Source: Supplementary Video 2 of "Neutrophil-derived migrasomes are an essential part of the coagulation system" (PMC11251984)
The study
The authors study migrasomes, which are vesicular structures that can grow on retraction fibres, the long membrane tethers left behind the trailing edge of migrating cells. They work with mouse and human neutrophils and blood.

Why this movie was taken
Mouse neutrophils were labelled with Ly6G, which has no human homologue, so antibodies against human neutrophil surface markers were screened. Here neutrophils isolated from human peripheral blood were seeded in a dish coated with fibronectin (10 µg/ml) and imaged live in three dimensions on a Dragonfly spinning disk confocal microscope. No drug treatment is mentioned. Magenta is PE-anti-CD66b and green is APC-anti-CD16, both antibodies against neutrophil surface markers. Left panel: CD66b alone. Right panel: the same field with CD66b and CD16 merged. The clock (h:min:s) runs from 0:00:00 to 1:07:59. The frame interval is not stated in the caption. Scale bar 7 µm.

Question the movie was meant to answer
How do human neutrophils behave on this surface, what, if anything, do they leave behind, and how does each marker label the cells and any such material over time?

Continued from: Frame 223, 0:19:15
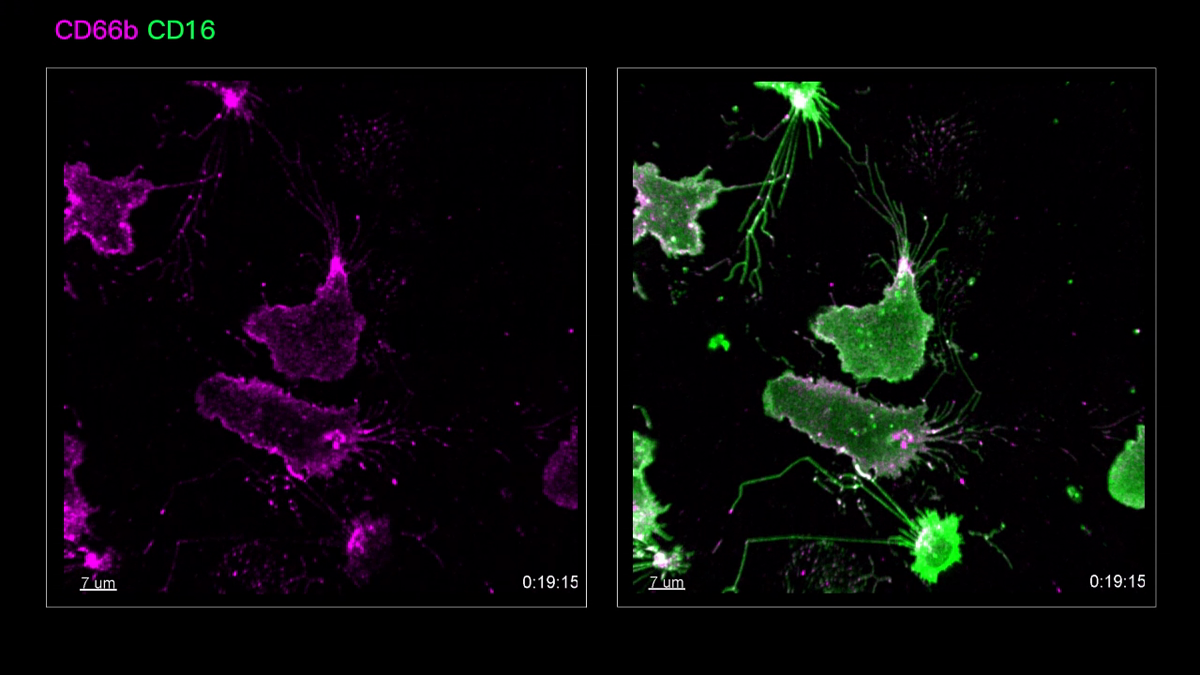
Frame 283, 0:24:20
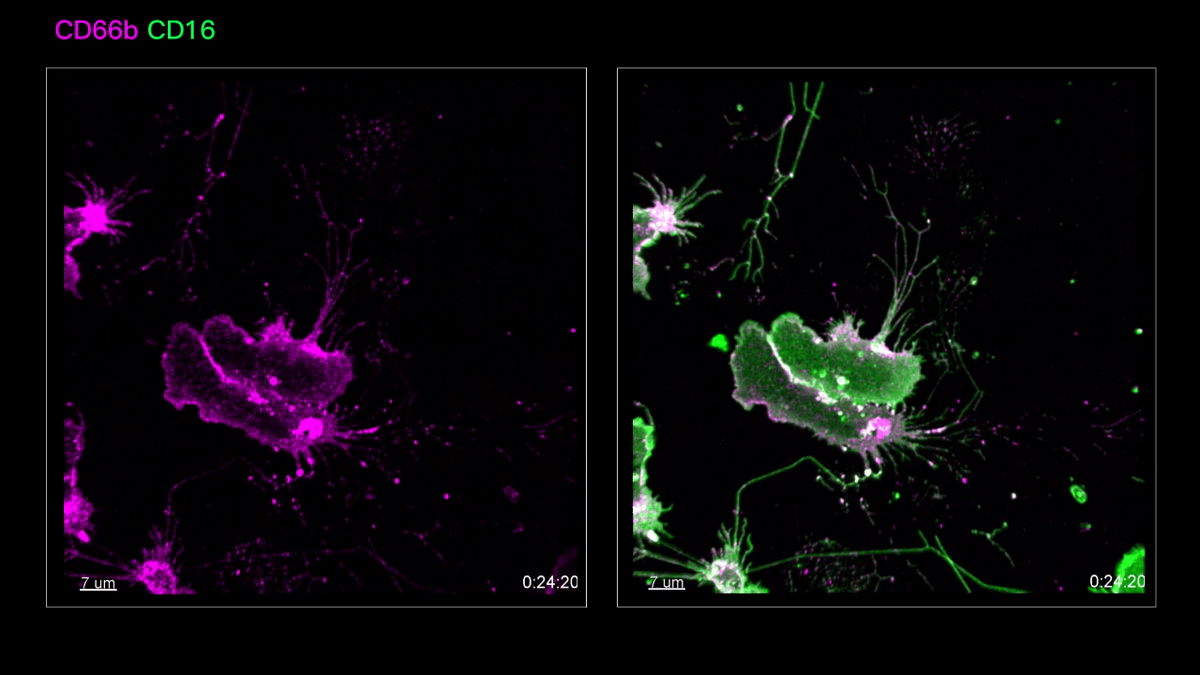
The neutrophils keep cycling between spreading and contraction, and contact now redirects two of them. The upper cell meets the right-hand cell's flank by 0:20:41 and stops advancing there. Its CD66b-rich uropod loosens into a ruffled margin, with its fibre fan still attached, and by 0:24:20 it has protruded sideways by about 10 µm, mostly after 0:22:05. The right-hand cell's front also broadens and turns, so the two lie side by side. Their seam is bright for both markers, probably from apposed or overlapping membranes. The right-hand cell's CD66b-dominant rear cluster curls into an arc and enlarges; internalised antibody-bound CD66b could explain this, as could folded membrane.

The lower-left knot, still tethered, is joined at 0:19:58 by a small CD16-rich patch several µm away. Within 43 s this is a cell about 16 µm wide with dim, even CD66b, rooted at the knot, so a lifted cell has probably landed again, as the central cell appeared to do. By 0:23:35 it has contracted to another spiky CD66b-rich knot; the upper-left cell contracts similarly.

The central and lower-edge cells leave view, but their CD16-rich fibres remain for minutes, with no clear migrasome growth.

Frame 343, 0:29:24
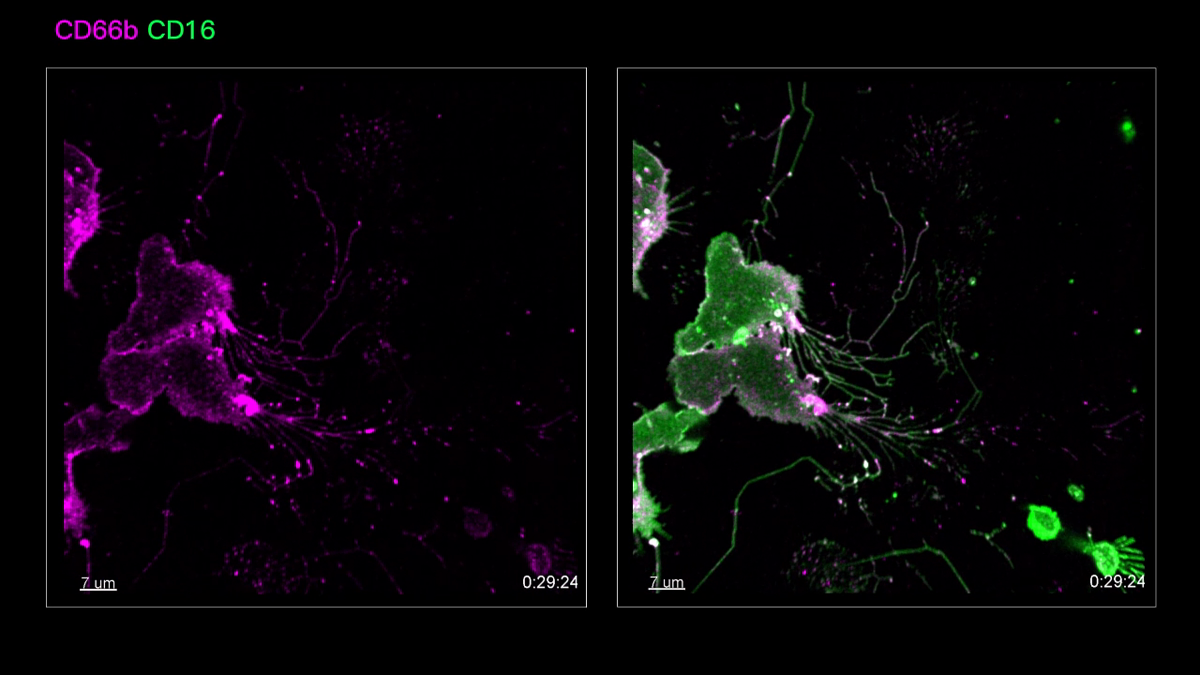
The two neighbouring neutrophils now peel apart at their rears. The upper cell pushes its front across the old fibre's branched tips by 0:26:32, while CD66b refocuses at its opposite end. Over the interval that rear withdraws some 20 µm, most of it between 0:25:05 and 0:27:14, paying out many CD16-rich fibres. Its older fan changes course near the root while its distal branches stay put, so only some attachments let go. The right-hand cell's rear advances about 13 µm with its CD66b-dominant cluster, which tightens into a cap. The seam shortens from the rear but persists between the fronts, as expected if its brightness comes from apposed membranes.

The upper-left cell respreads and its CD66b knot loosens. The lower-left cell leaves, yet its kinked fibre persists. By 0:28:40 a further cell enters from the left edge and comes up against the right-hand cell's front.

Near the lower right, a broad CD16-rich, CD66b-poor cell is replaced within 90 s by two small bodies joined by a faint haze, possibly one partly lifted cell.

The CD16-rich body disappears where the advancing fronts reach it; uptake, displacement and overlap are all possible. Beads on fibres persist without clear swelling.

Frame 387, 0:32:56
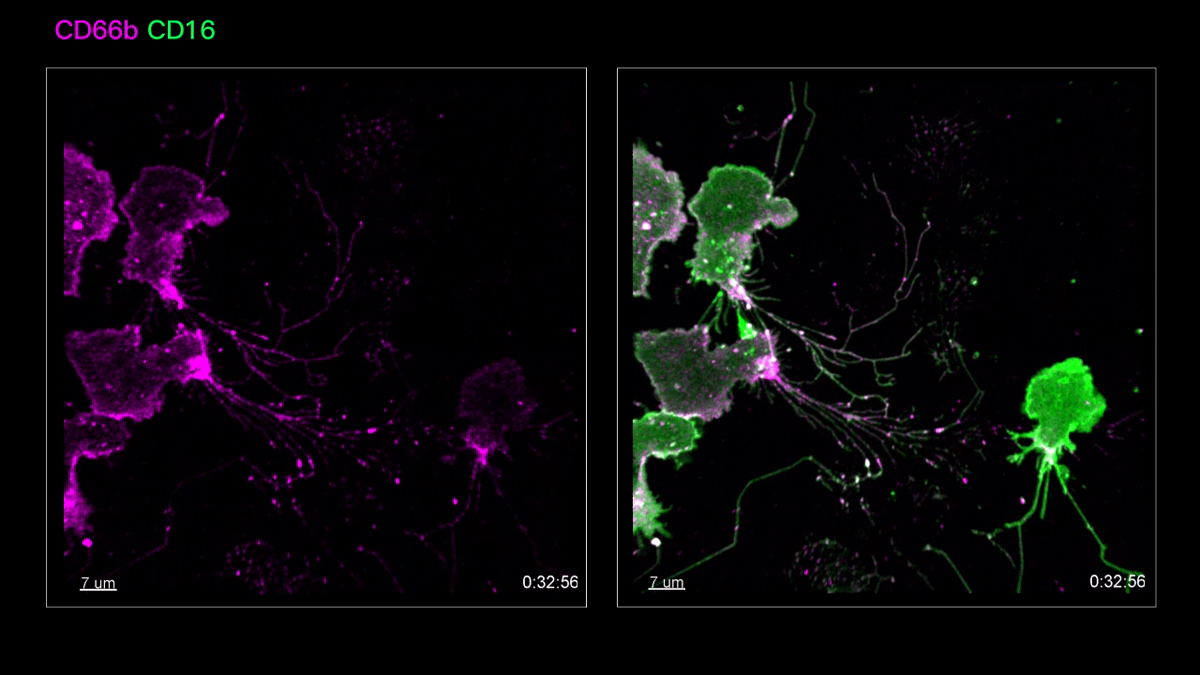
The lower-right neutrophil supports the earlier guess that its two bodies were one partly lifted cell. They merge by 0:30:07 into a spread cell about 16 µm wide, which then crawls some 23 µm in three minutes. It cycles quickly: by 0:31:32 it is a thin column with CD66b at its fibre-bearing base, by 0:32:15 it is broad with dim, even CD66b and wavy fibres, and by 0:32:56 it is polarised again on straight ones. CD66b clustering and fibre tension thus rise together with rear contraction. One fibre loses its link to the cell and regains it, again suggesting slack rather than breakage.

Its edge also reaches the CD16-rich body, about 3 µm long, that had lain on bare fibronectin. By 0:31:32 a ring-like body of that size clings to the cell's flank, and by 0:32:56 one lies against a rear fibre, so the cell has probably picked it up.

The upper cell's front gains about 10 µm before its rear releases, jumping a similar distance within 43 s, as expected if adhesion holds until tension overcomes it. It separates from the right-hand cell, leaving CD16-rich strands and a small CD16-rich fragment at their old seam. The right-hand cell's CD66b-dominant cap also advances about 11 µm.

Older fibres mostly persist, though one near the lower edge shortens progressively. No bead clearly swells.

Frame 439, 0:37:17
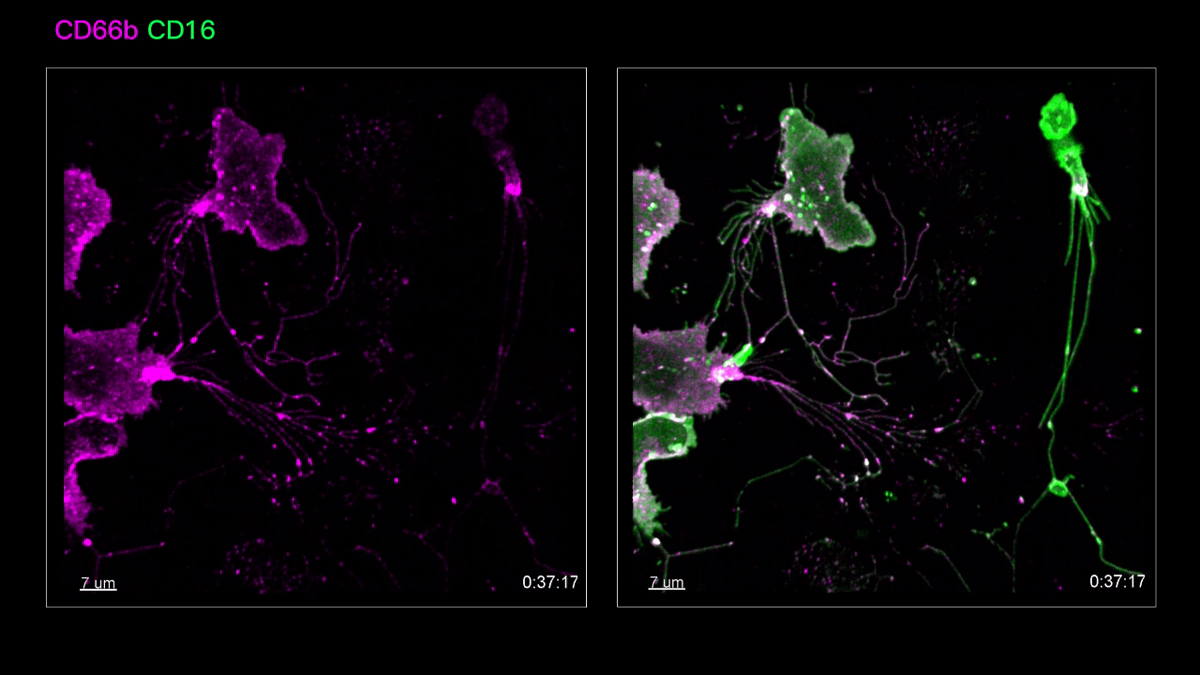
The lower-right neutrophil migrates fast and persistently, leaving some of its membrane on the fibronectin. Its rear advances about 50 µm in just over four minutes, with the front keeping pace overall through repeated spreading and narrowing. CD66b tightens at the rear as it narrows. Most early fibres let go, and by 0:37:17 two long ones carry most of the CD16-rich connection, nearly straight and probably under tension.

A CD16-rich, CD66b-poor body about 3 µm across stays behind on this trail. At 0:33:40 it hangs on a short strand, by 0:35:08 it is stretched between two fibres, and by 0:37:17 it sits, apparently hollow, in a fibre fork. It looks like a migrasome, but it lay beside the rear from the start, does not grow steadily, and matches the loose body this cell had just crossed. A captured particle is therefore more likely than a vesicle formed on the fibre.

The upper cell turns about 90° and pulls its rear some 18 µm, bending old fibres around anchored points. CD16 puncta in its body could be internalised antibody. The right-hand cell's rear tapers, straightening its CD66b-rich fibres near the root. Fibre labelling thus largely mirrors the parent cell's marker ratio.

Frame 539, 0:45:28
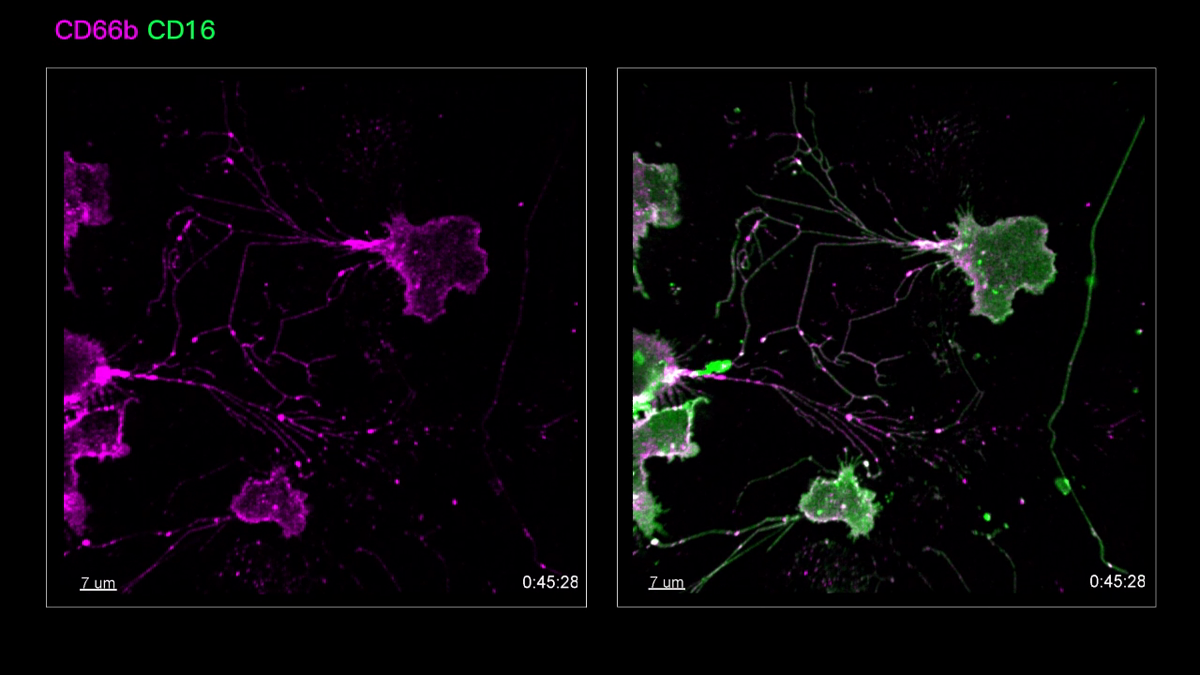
The fast neutrophil's body has left view by 0:38:43, but its membrane record keeps changing. Its two long fibres reduce to one, whose upper part swings outward as it straightens, so the departed cell is probably still pulling. The fork's side branch goes between 0:39:29 and 0:40:13. The CD16-rich body outlasts it by more than five minutes as a compact side body, steady at about 3 µm, so it is not merely a stretched web, but it does not grow either. A second CD16-rich spot overlies the fibre at 0:45:28. A similar blurred body floats nearby in the two preceding frames, so this one is probably drifting above the fibre.

The upper cell moves roughly 35 µm, its front leading until the CD66b-rich rear releases. It crosses an older kinked fibre, whose free end now links to its rear margin; adhesion, displacement or partial uptake could explain this.

A neutrophil crawling in from the lower edge spreads, then contracts by 0:43:54, stretching fibres bearing both markers.

The right-hand cell's rear withdraws about 7–10 µm, gathering its fan into a CD66b-rich stem. A CD16-rich, CD66b-poor fragment beside it follows only partway, so it is probably caught on fibres. From 0:43:54 a CD16-bright patch also shows beneath or beside this cell at the field edge.

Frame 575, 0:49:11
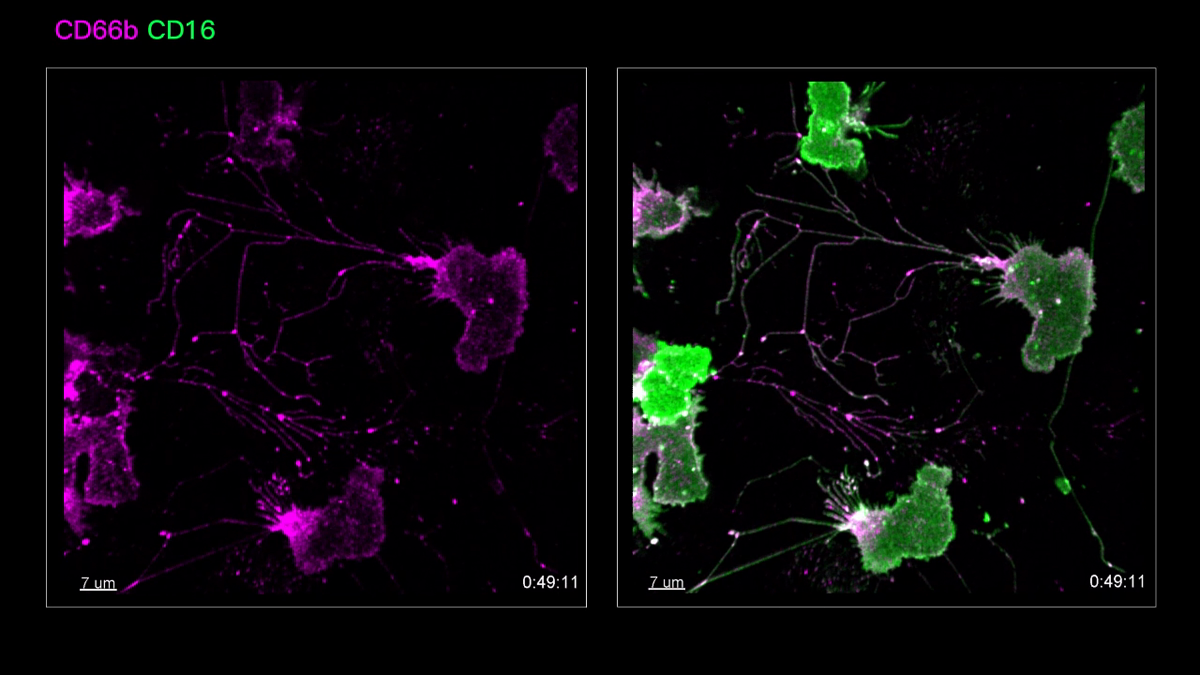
The neutrophils keep spreading and contracting, and another CD16-bright cell spreads where only a fragment had been conspicuous. Beside the right-hand cell's rear, a CD16-bright, CD66b-poor patch expands by 0:47:42, reaches the fragment by 0:48:26 and is cell-sized by 0:49:11. The fragment may have been the tether of this cell, lifted and now landing again, or may simply be overrun by it. Meanwhile the CD66b-rich stem shortens and its bundle breaks up, though the distal fan stays anchored.

A similar CD16-bright cell enters from the upper edge, spreads, then draws out CD16-rich fibres where its sparse CD66b gathers; both marker ratio and polarity recur.

The lower cell contracts to a spiky knot by 0:46:14 and respreads with even CD66b. By 0:49:11 it is strongly polarised, with a CD66b-rich uropod and short, beaded fibres.

The upper cell reaches the long fibre and extends a lobe beside it, possibly guided by it. The small CD16-rich spot shifts about 6 µm along the fibre in 46 s, then lies off it as a blur, as expected of a drifting body rather than a migrasome. The larger side body persists without growing.

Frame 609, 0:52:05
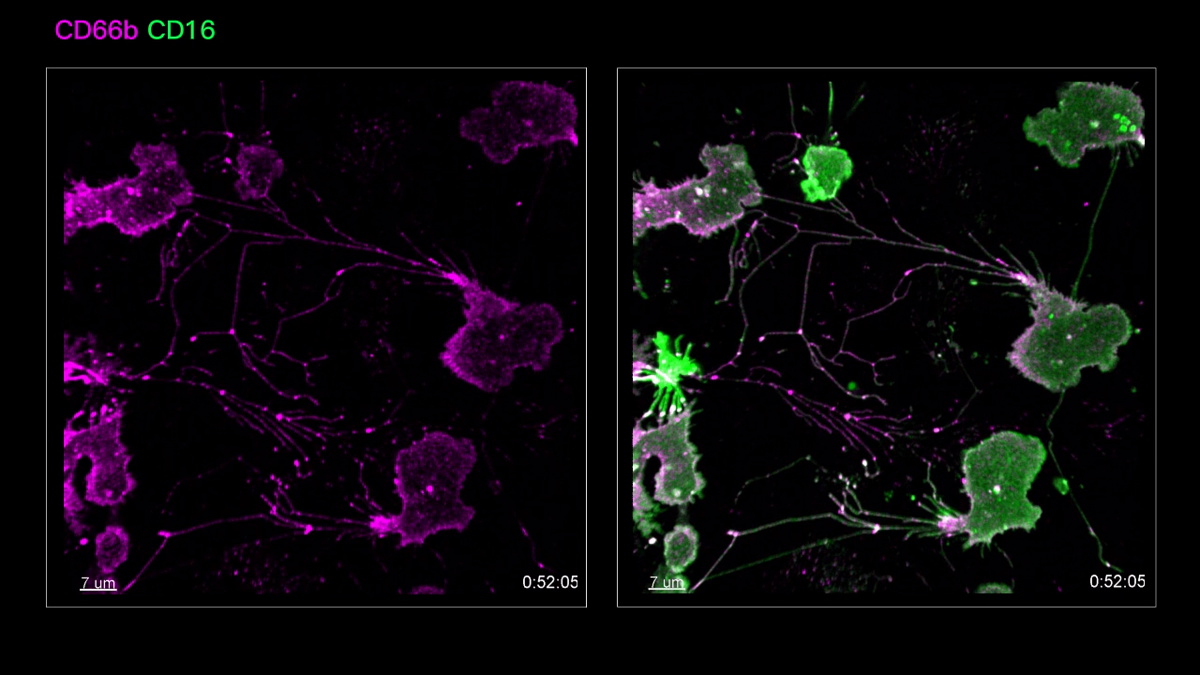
The neutrophils are again contracting and pulling away. The CD16-bright cell that spread beside the old CD66b-rich stem stays broad until 0:49:53, then contracts, drawing out CD16-rich fibres whose clubbed tips carry both markers. These may be migrasome candidates or simply adhesion sites; no swelling sequence is visible. The CD16-bright cell at the upper edge shrinks to a spiky knot, then by 0:52:05 respreads ahead of it as its CD66b cluster disperses.

The lower cell's front and uropod each advance about 18 µm, through narrowing and respreading, and its short beaded fibres become a long trail. The upper cell turns and crosses the long CD16-rich fibre, which persists on both sides, so crossing does not simply clear it.

Another cell crawls about 17 µm in from the upper right, then gathers CD66b at its fibre-bearing rear. CD16-rich puncta cluster there, possibly internalised antibody or ingested membrane. The long fibre's side body still does not grow.

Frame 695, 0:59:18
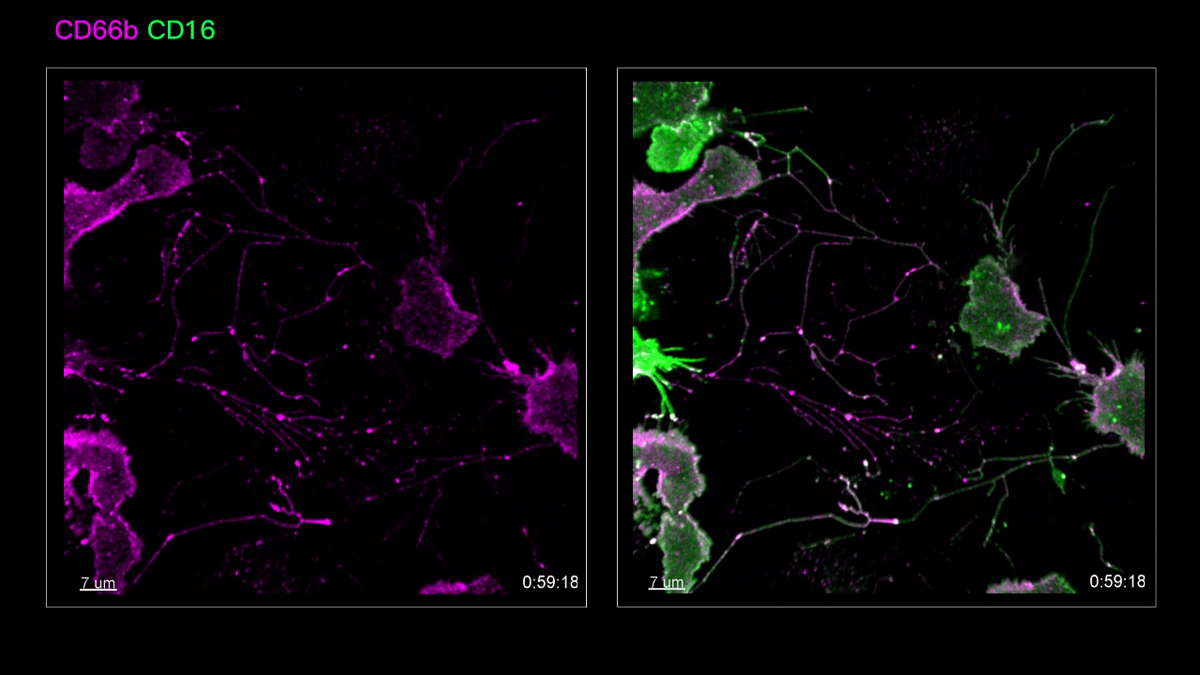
The neutrophils combine fast, persistent crawling with repeated rear release, and their discarded fibres outlast the cells that made them, although passing cells can cut or displace them. The upper-right cell crawls about 40 µm, narrowing behind a CD66b-rich uropod at 0:57:53, then broadening by 0:59:18 as CD66b disperses. Its CD16-rich puncta leave the rear and travel within the body, supporting internalised antibody or ingested membrane.

The lower cell meets the former upper cell by 0:53:32, then slips along its flank and out of view, so contact does not stop it. Behind it remain a CD66b-rich stump and a more CD16-rich trail, so one cell's fibres need not share one marker ratio. The former upper cell stays linked to its old fan by a single strand until 0:55:43; the strand's middle is lost where the upper-right cell crawls across it, leaving a stub at each side and the distal branches anchored.

The middle of the long CD16-rich fibre likewise disappears where cells crossed, probably broken or displaced. Its side body survives, shifted by 2–3 µm and now hanging from the new trail, without convincing growth. Both CD16-bright cells spread and contract again, stretching fibres; their clubbed tips do not clearly swell.

